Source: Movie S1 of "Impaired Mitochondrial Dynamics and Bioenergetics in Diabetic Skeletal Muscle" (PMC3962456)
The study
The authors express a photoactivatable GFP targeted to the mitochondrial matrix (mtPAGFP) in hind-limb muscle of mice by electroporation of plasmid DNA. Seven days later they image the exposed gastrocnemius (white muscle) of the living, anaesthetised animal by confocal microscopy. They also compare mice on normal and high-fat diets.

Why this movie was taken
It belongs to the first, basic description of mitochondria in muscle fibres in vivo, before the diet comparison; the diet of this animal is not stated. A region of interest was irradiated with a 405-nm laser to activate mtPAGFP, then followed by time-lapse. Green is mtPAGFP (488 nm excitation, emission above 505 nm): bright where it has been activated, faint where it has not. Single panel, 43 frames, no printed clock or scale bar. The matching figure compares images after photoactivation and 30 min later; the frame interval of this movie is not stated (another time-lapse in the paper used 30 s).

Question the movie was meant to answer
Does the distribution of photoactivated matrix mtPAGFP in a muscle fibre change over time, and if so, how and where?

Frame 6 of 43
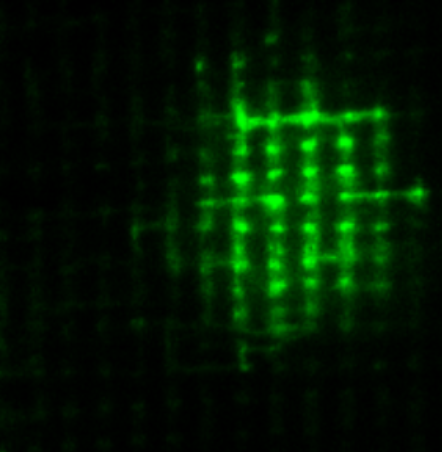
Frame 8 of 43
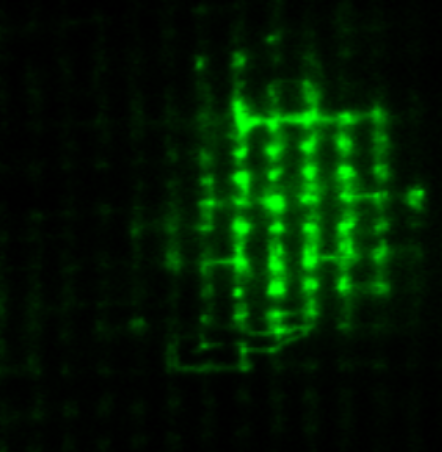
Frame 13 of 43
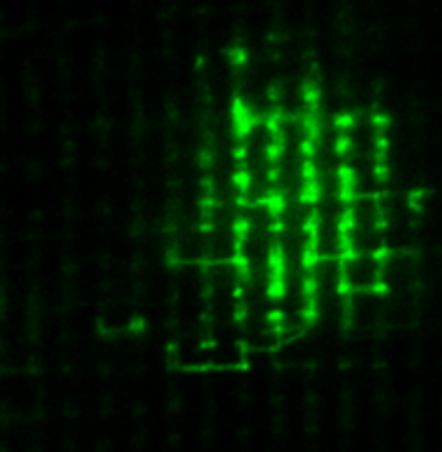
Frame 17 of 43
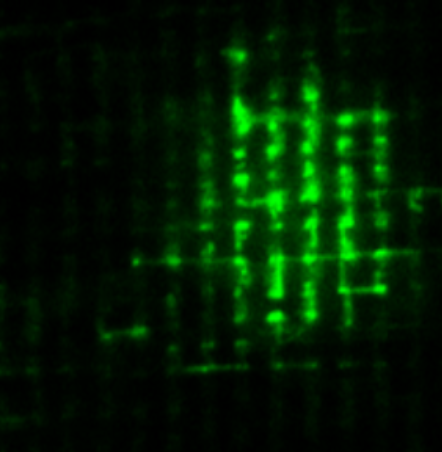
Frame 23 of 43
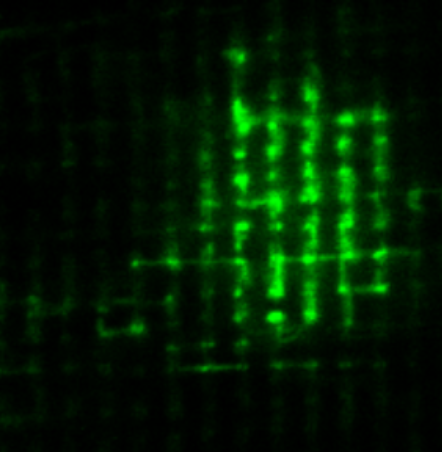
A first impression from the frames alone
A mitochondrion grows a thin matrix-bearing process away from the core after its visible inward link fades. Seen: the link to the core fades by about frame 8, the node opens into a C by about frame 11, and from frame 13 a thin process leaves its upper limb and lengthens to the field edge by 16. Known: nanotunnels are described in muscle. Inference: the order suggests an organelle that detaches, reshapes and then probes outward. Earlier notes report that the recipient in the next row, in the paper's companion movie, brightens once the process reaches it. Loss of an inward link before outward growth is not explained by the background.

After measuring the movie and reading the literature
Muscle mitochondrion sends out a thin tube
One outlying muscle mitochondrion grows a thin tube that reaches and brightens its neighbour, as the paper's own Figure 2 shows, but it does not first lose its visible connection to the bright area: that faint thread is bright just before the tube appears and is still visible, though weaker, while the tube grows.

The first reader described a mitochondrion just beyond the activated block of a living muscle fibre: it seems to lose its thread to the bright core, opens into a C, and then grows a thin matrix-bearing process outward. What follows rests on one mitochondrion in one recording, in one optical plane, with a matrix label only; continuity of the tubes was not tested.

The growth is seen. In Movie S1 a line appears beyond the upper limb at frame 13 and reaches the field edge over the next frames, far above local noise. Movie S2 is the same recording with a field that extends further out. There the tip advances over frames 9-14, the next mitochondrion jumps from 10 to 31 grey levels at frame 15, and the donor dims. A second process later extends and withdraws.

The interesting part was the order, detachment before growth, and this fails. Movie S1 is unevenly spaced: it omits six frames between 12 and 13 and eleven between 16 and 17, all present in S2. In S2 frames 5-8, just before the tip appears, the inward thread has contrast 18-36 against a null 95th percentile of 6. It exceeds that level in 8 of 8 frames before growth, 1 of 2 at its start, 3 of 4 during growth and 13 of 13 in frames 25-37. Averaged over frames 11-13 it is continuous across the gap. Figure 2A at 10 min also shows a faint inward line while the process is out.

Some measurements go against a constant link. Contrast falls about two-fold around outgrowth, and dividing by the brightness of the neighbouring row does not remove the fall. Only 5 of 10 frames in 15-24, and 2 of 8 at the end, exceed the null. Link, row and process do brighten and dim together, as a focus change would give, but focus as the cause is inference. A real thinning at the start of growth remains possible. S2's frame order is assumed; leaving out its one doubtful frame, 5, does not change the result.

The best reading, about 85%, is an ordinary nanotunnel growing from a mitochondrion that keeps a faint inward thread. A matrix label cannot separate growth from filling of an empty tube for the first process.

The paper reports the event itself: extension, fusion, donor and recipient traces and later retraction. Nanotunnels in human muscle and extending, retracting tubules in cultured cells are also in print. Nothing established is left as new. The useful caution is that Movie S1 should not be used for the order or speed of events without the frames kept in Movie S2.

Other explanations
1. Detaches first, then probes outward (the first reader's): about 3%. For: faint link at S1 frames 8-12. Against: link 18-36 in S2 frames 5-8, just before the tip, and visible in 3/4 frames during growth.
2. Real thinning or brief interruption of the link at the moment of outgrowth, then partial recovery: about 12%. For: minimum at S2 frames 9-10, link/row ratio also lower there (0.09, 0.08). Against: even there the averaged link (7.8) exceeds all six null rows (at most 4.9), and the row dims in the same frames. Needs a z-stack.
The next two concern the process rather than the link, and can hold together with the best reading.
3. The process pre-existed and came into focus: about 5%. Against: progressive tip, flat recipient until frame 15, donor falling; the second process lengthens (tip 166 px at frames 43-45) and shortens (141 px at 47).
4. A pre-existing matrix-poor tube fills with fluorescent matrix: about 10% for the first process. A matrix label cannot exclude it. The withdrawal of the second process argues for true movement there.

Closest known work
PMC3962456 (source, opened): nearest; same mitochondrion, same outgrowth, same donor and recipient signals. It does not claim prior detachment, and the pixels do not show it. Nothing established is left as new.
PMC6513570 (opened at passages): 3D EM of human muscle; nanotunnels free-ended (19%) or connecting (81%) of 399 in mtDNA disease. Static, so no order of events.
PMC7478960 (opened at passages): thin mitochondrial tubules extended and retracted by KIF5B in cultured cells. Same kind of movement, different cells; motor untested here.
PMC10998583 (opened at passages): a tubule protrudes, then disconnects or retracts, in cultured cells. The disconnection concerns the new tubule and comes after protrusion, unlike the first reader's order.
The cardiac nanotunneling papers and the skeletal-muscle fusion paper recalled from memory were not found in the collection and were not opened.

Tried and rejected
The first link and process profile used the wrong rows (y 210-235 instead of about 186-199) and measured nothing; redone in a check. A balance over donor, process and recipient, to ask whether the donor was isolated, varied from 73,500 to 106,600 in total and cannot decide. A splice artefact creating the process at S1 frame 13 was rejected, because S2 holds the missing frames and shows the tip starting at frame 10. Dimming of the core row as the full explanation of the fading was rejected, because the ratio of link to row also falls.

